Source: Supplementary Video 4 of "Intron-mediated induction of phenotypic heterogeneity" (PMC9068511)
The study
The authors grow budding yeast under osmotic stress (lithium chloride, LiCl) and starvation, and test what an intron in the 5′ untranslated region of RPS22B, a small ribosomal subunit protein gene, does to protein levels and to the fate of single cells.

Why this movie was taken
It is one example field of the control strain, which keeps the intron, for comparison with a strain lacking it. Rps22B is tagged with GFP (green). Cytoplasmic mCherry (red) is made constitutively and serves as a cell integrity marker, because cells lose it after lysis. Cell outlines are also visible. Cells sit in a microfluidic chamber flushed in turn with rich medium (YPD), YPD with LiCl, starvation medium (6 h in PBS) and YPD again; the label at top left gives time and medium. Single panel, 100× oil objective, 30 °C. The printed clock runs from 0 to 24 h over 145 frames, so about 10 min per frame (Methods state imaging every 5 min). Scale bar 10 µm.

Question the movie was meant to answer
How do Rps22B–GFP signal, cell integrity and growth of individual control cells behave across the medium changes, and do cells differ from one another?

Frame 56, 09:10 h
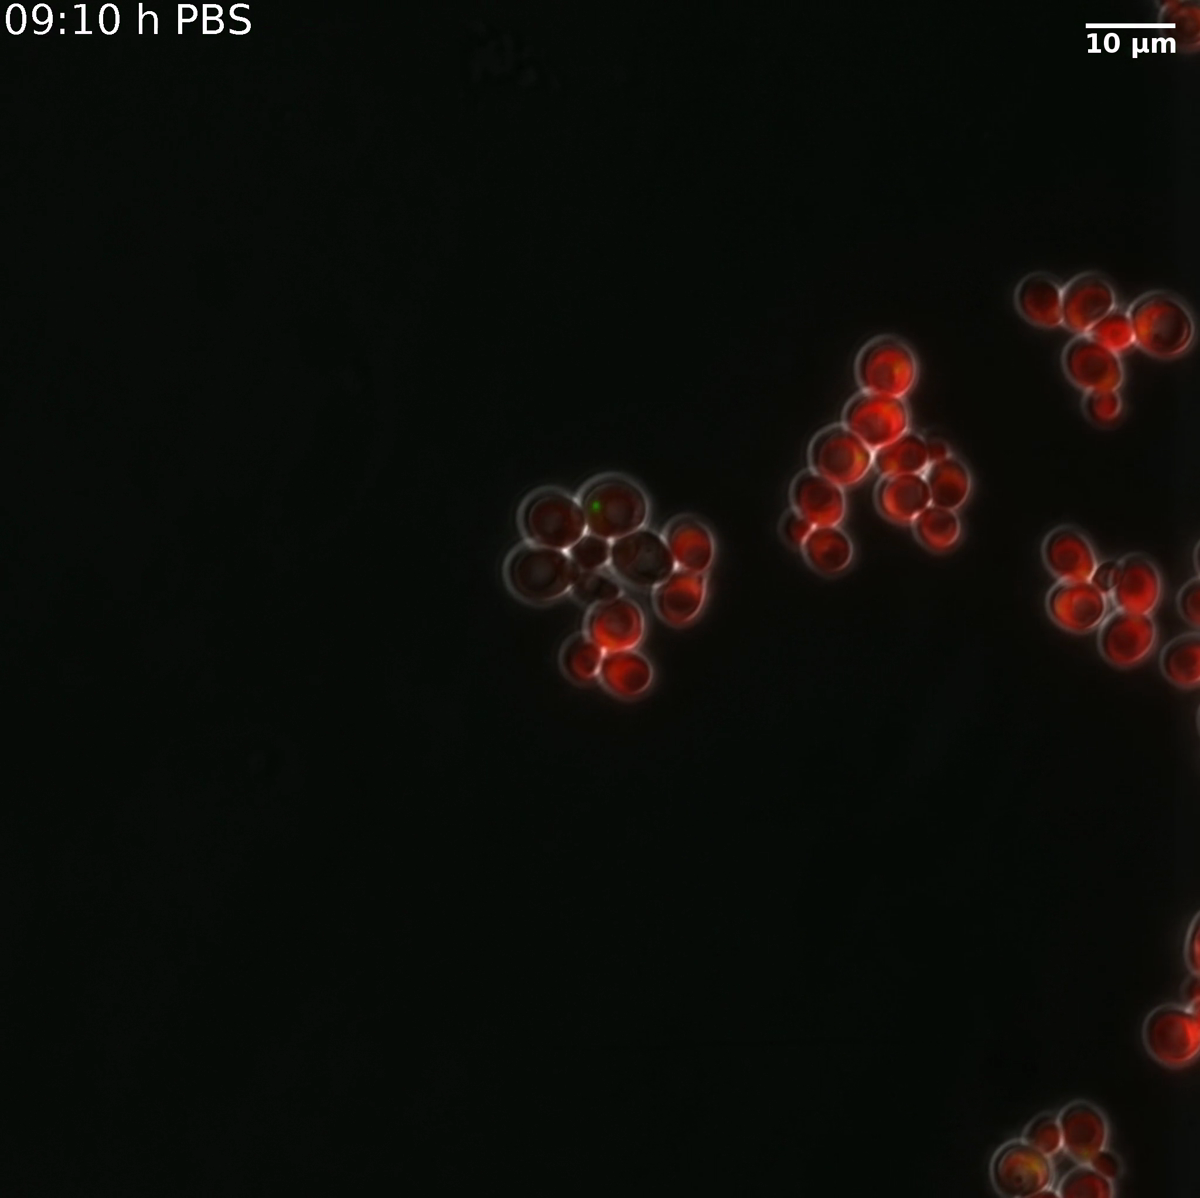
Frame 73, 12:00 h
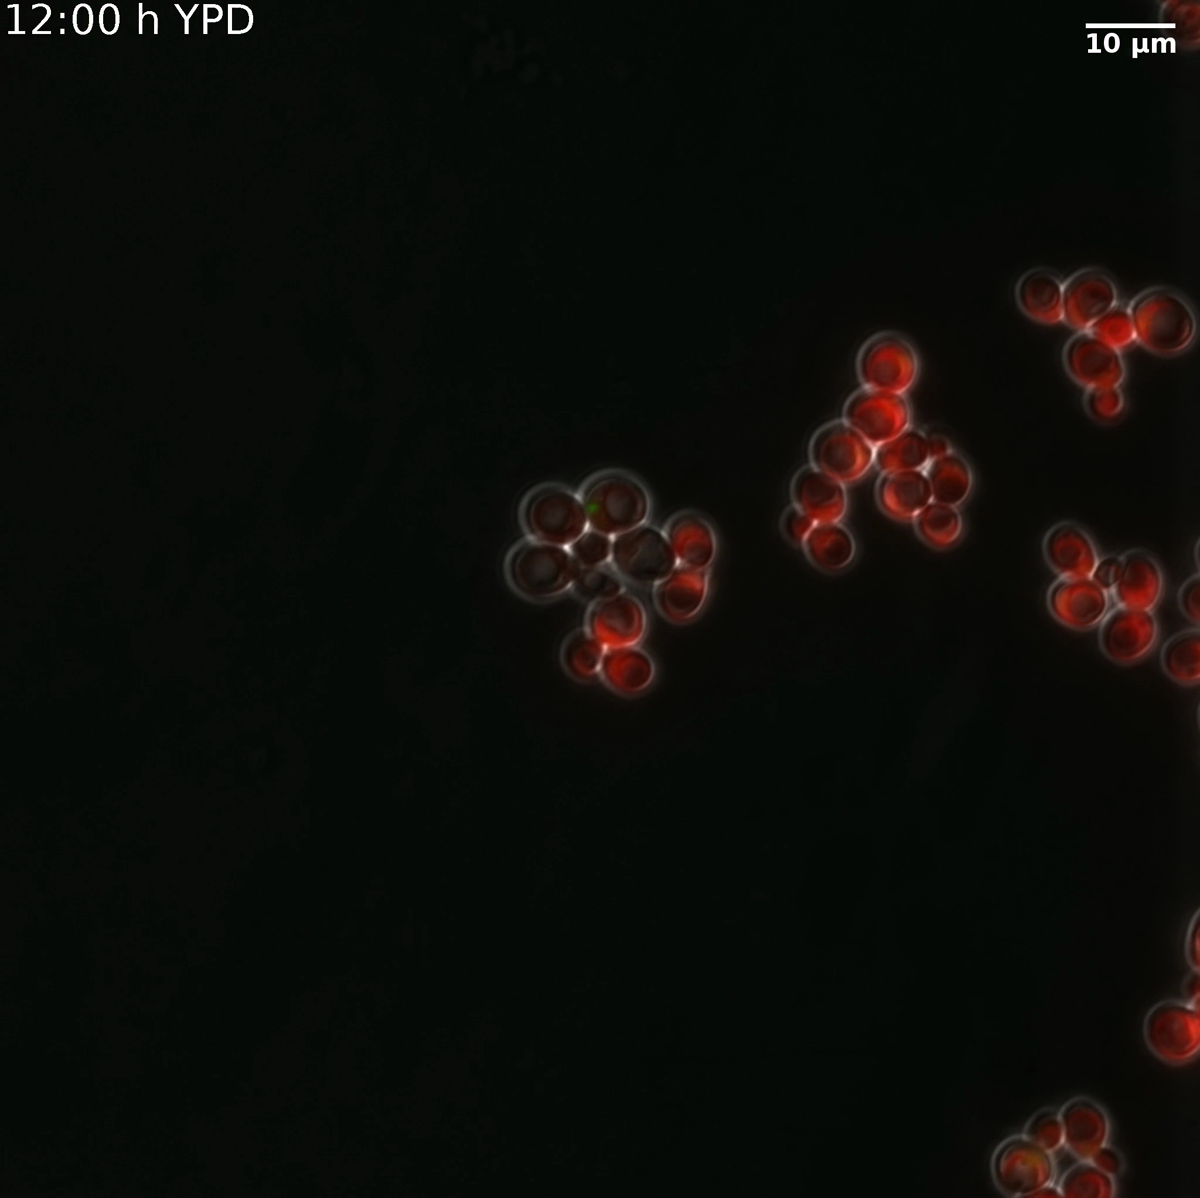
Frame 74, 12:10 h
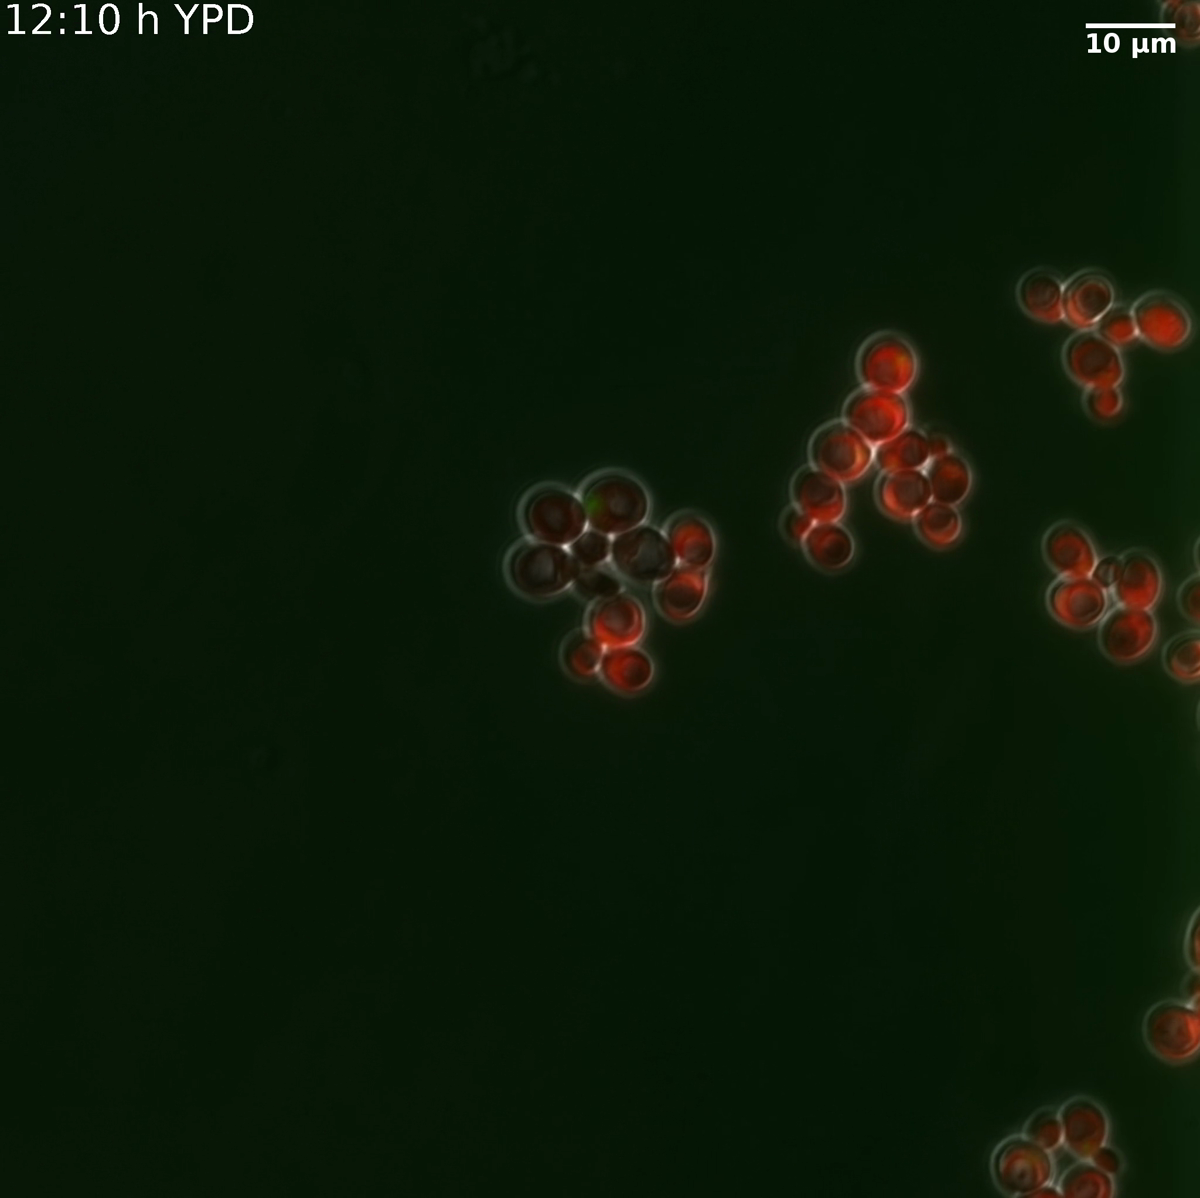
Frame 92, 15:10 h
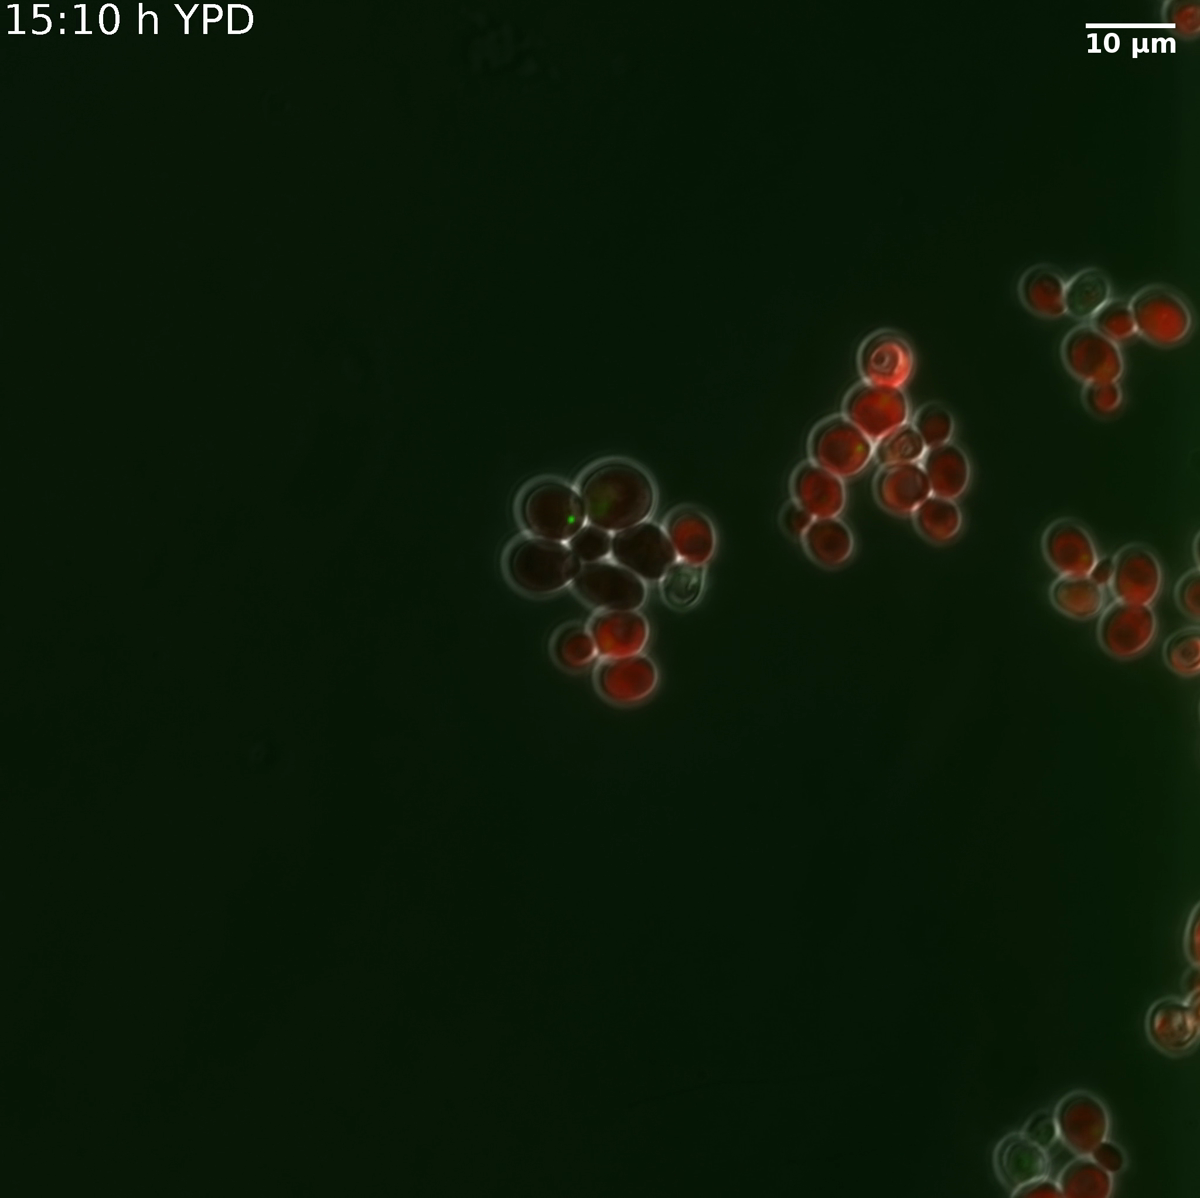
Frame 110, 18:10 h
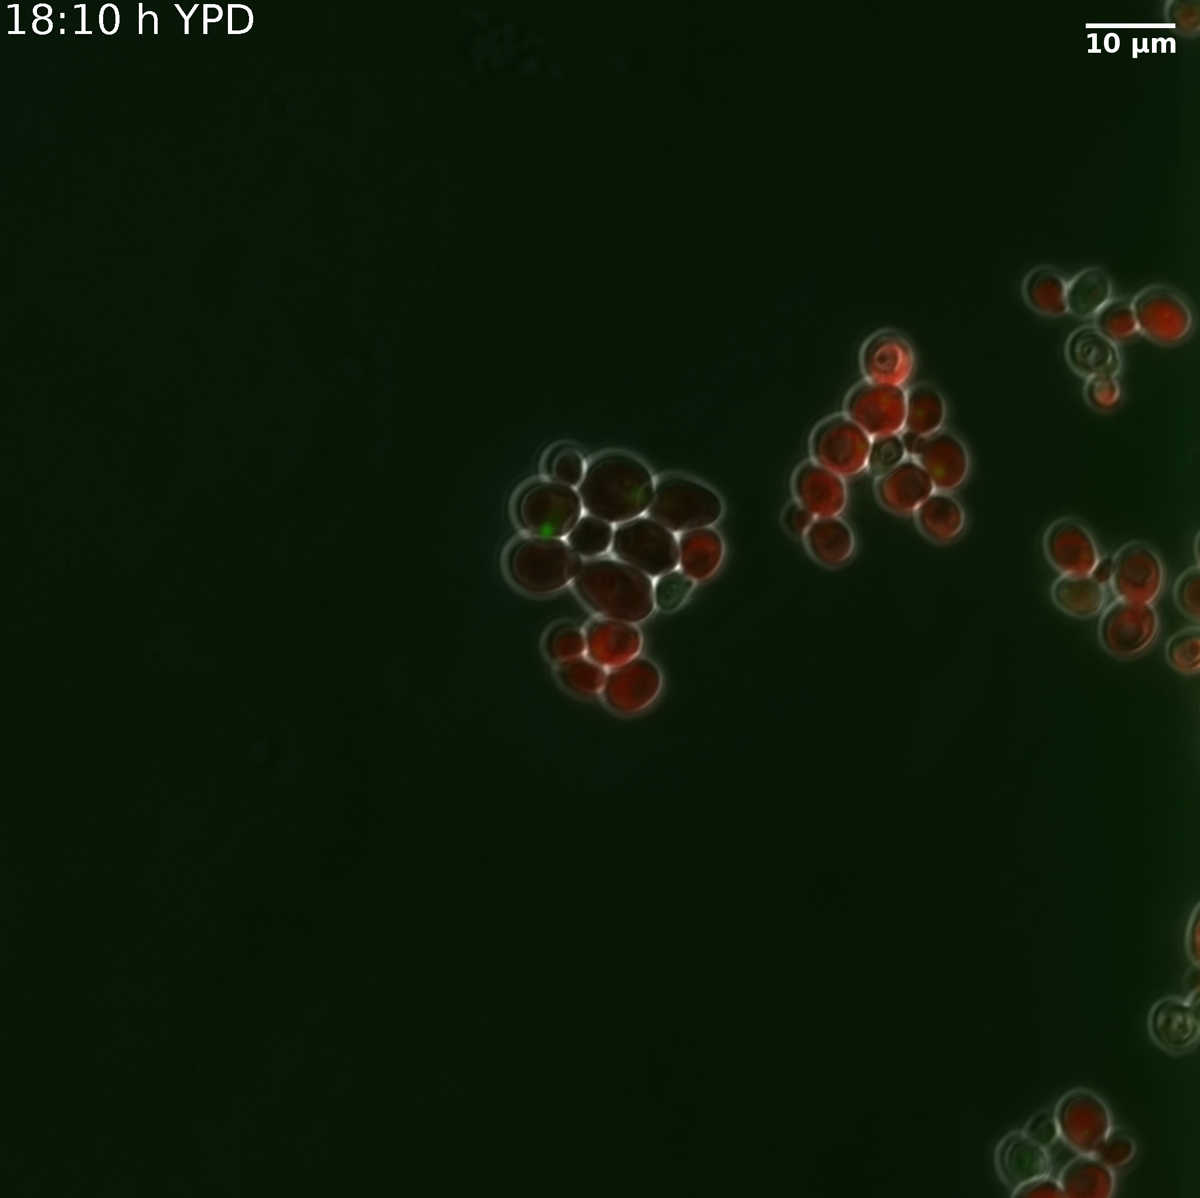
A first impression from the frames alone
First lysis starts within minutes of refeeding, after six hours of starvation with no visible lysis. Seen: no cell loses mCherry in PBS. The first ring-like interior appears at 12:10, just as the medium glow returns. Others follow from about 12:20, and two cells have lost most mCherry by 13:10. Inference: nutrient return itself triggers failure, perhaps through the osmotic step, a glucose-driven PKA or metabolic burst, or damage that stays latent until metabolism restarts. The onset looks too fast for a cause that needs much new growth.

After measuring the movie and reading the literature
Starved yeast mostly burst after refeeding starts
In one field of starved yeast none of 28 cells broke open in nearly six hours without food but 5 did within three hours of refeeding, although in a related strain 2 of 38 were already broken, and 2 more failing, before the food returned.

Whether refeeding causes the lysis is untested: there is no arm kept in PBS beyond 12 h. What can be checked is timing, and that largely holds.

In the control field the medium glow returns between frames 73 and 74. Of 28 mCherry-positive cells, none lost the marker in PBS, about 168 cell-hours; five did in the next three hours. Two of the three named cells fell to about a third of their signal by 13:10. The third needs correcting: its ring-like vacuole was visible in PBS, and its mCherry first brightened, then drained slowly. Only two cells lysed in the first hour, so this field alone does not show a sharp burst, and the three cells that jumped at the switch frame did not lyse within three hours.

It is not a focus or display effect. In the same frames neighbouring cells darken and their vacuoles shrink as they recover, while lost mCherry never returns.

The intron-deletion movie sharpens and limits the claim. Eleven of 38 cells change abruptly in the frame when YPD arrives, and all eleven later lose mCherry; fifteen meet the lysis rule within three hours. But two cells met it 10-30 minutes before YPD arrived and two more had begun to fade: four before, thirteen after, by onset. So 'no lysis in PBS' is true of the control field only, and the hazard was already rising. After 12 h in spent medium, cells by eye also lyse after YPD, from about 40 minutes to hours later. After the shorter spent-medium starvation I saw no lysis on an overview. Neither of these movies was counted cell by cell.

The preferred reading, at about 0.55, is that starvation after LiCl damages some cells and refeeding brings their collapse forward. Deaths due then anyway remain possible (0.25). A plain osmotic burst is less likely: the change from LiCl medium to PBS lysed none of 28, and most outlines barely changed at refeeding, though one cell's outline shrank sharply. Six dying cells filled with bright mCherry before losing it, hinting at vacuole collapse first; without a vacuole marker this is inference.

The paper already says cells lyse after starvation and nutrient replenishment. Its intron-deletion figure compares a time before starvation with one ten hours after refeeding, labelled 'dead after starvation', so it does not show when death occurs. Rapid death on sugar or sudden substrate is known in yeast. What is left is the timing in this setting, and a caution that some apparent starvation mortality may be refeeding mortality.

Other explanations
1. Deaths due at about this time anyway (rising starvation hazard). For: PBS-phase lysis in 2 of 38 and fading onset in 2 more in Video 3. Against: 11 of 38 cells change in the one frame YPD arrives; in Video 1 lysis follows YPD after 12 h, not 6 h. Not excluded without a continued-PBS arm. About 0.25.
2. Osmotic or flow step on switching as sole cause. For: one-frame changes; A1 outline radius 30.2 to 24.8 px in one frame, though A1 kept mCherry to frame 110. Against: the larger expected down-step, LiCl-YPD to PBS, lysed 0 of 28; other outlines moved little (E1 29.8 to 31.0, M1 34.2 to 35.8, C1 21.8 to 21.5); deaths trail over hours. Osmolarities were not measured. About 0.15.
3. Sugar-driven metabolic or membrane-potential failure: timing fits, untested; one possible form of the preferred reading.
4. Display or focus artefact: glow and phase scaling do change at the switch, but neighbours in the same frames differ and lost mCherry does not return. Under 0.05.

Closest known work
PMC9068511 (source, opened): same cells; reports lysis after refeeding. Left over: when it starts, and that a few deletion cells fail before YPD.
PMC12584742 (opened, passages), nearest outside paper: sugar-induced cell death; it cites signs within 15 min and a necrosis-like death when exponential yeast go into glucose-only solution. Same: fast loss of integrity on sugar. Differs: no other nutrients, assays at 37 °C, prevented at neutral pH, no prior starvation; here complete YPD after PBS.
PMC7815144 (opened, passages): models substrate-accelerated death and cites 7% of wild-type yeast becoming non-viable on a galactose-to-glucose switch. Same: a minority fail on sudden rich substrate. Differs: imbalance reversible for hours; lysis in minutes not shown in the passages read.
PMC5349229 and PMC6035838: search abstracts only, not opened.

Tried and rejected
Automatic segmentation merged touching cells, so discs were hand-placed. Cluster-footprint area as a swelling test jumped with the halo threshold and is not used. Outline radii on free arcs drift with cluster movement; weak evidence only. Disc decline in PBS was not counted as lysis, since vacuole growth lowers it and it can reverse after YPD. E2's ring as a new refeeding event rejected: already there in PBS. Not done: per-cell counts in Videos 1 and 2; a test allowing for clustering of dying cells.

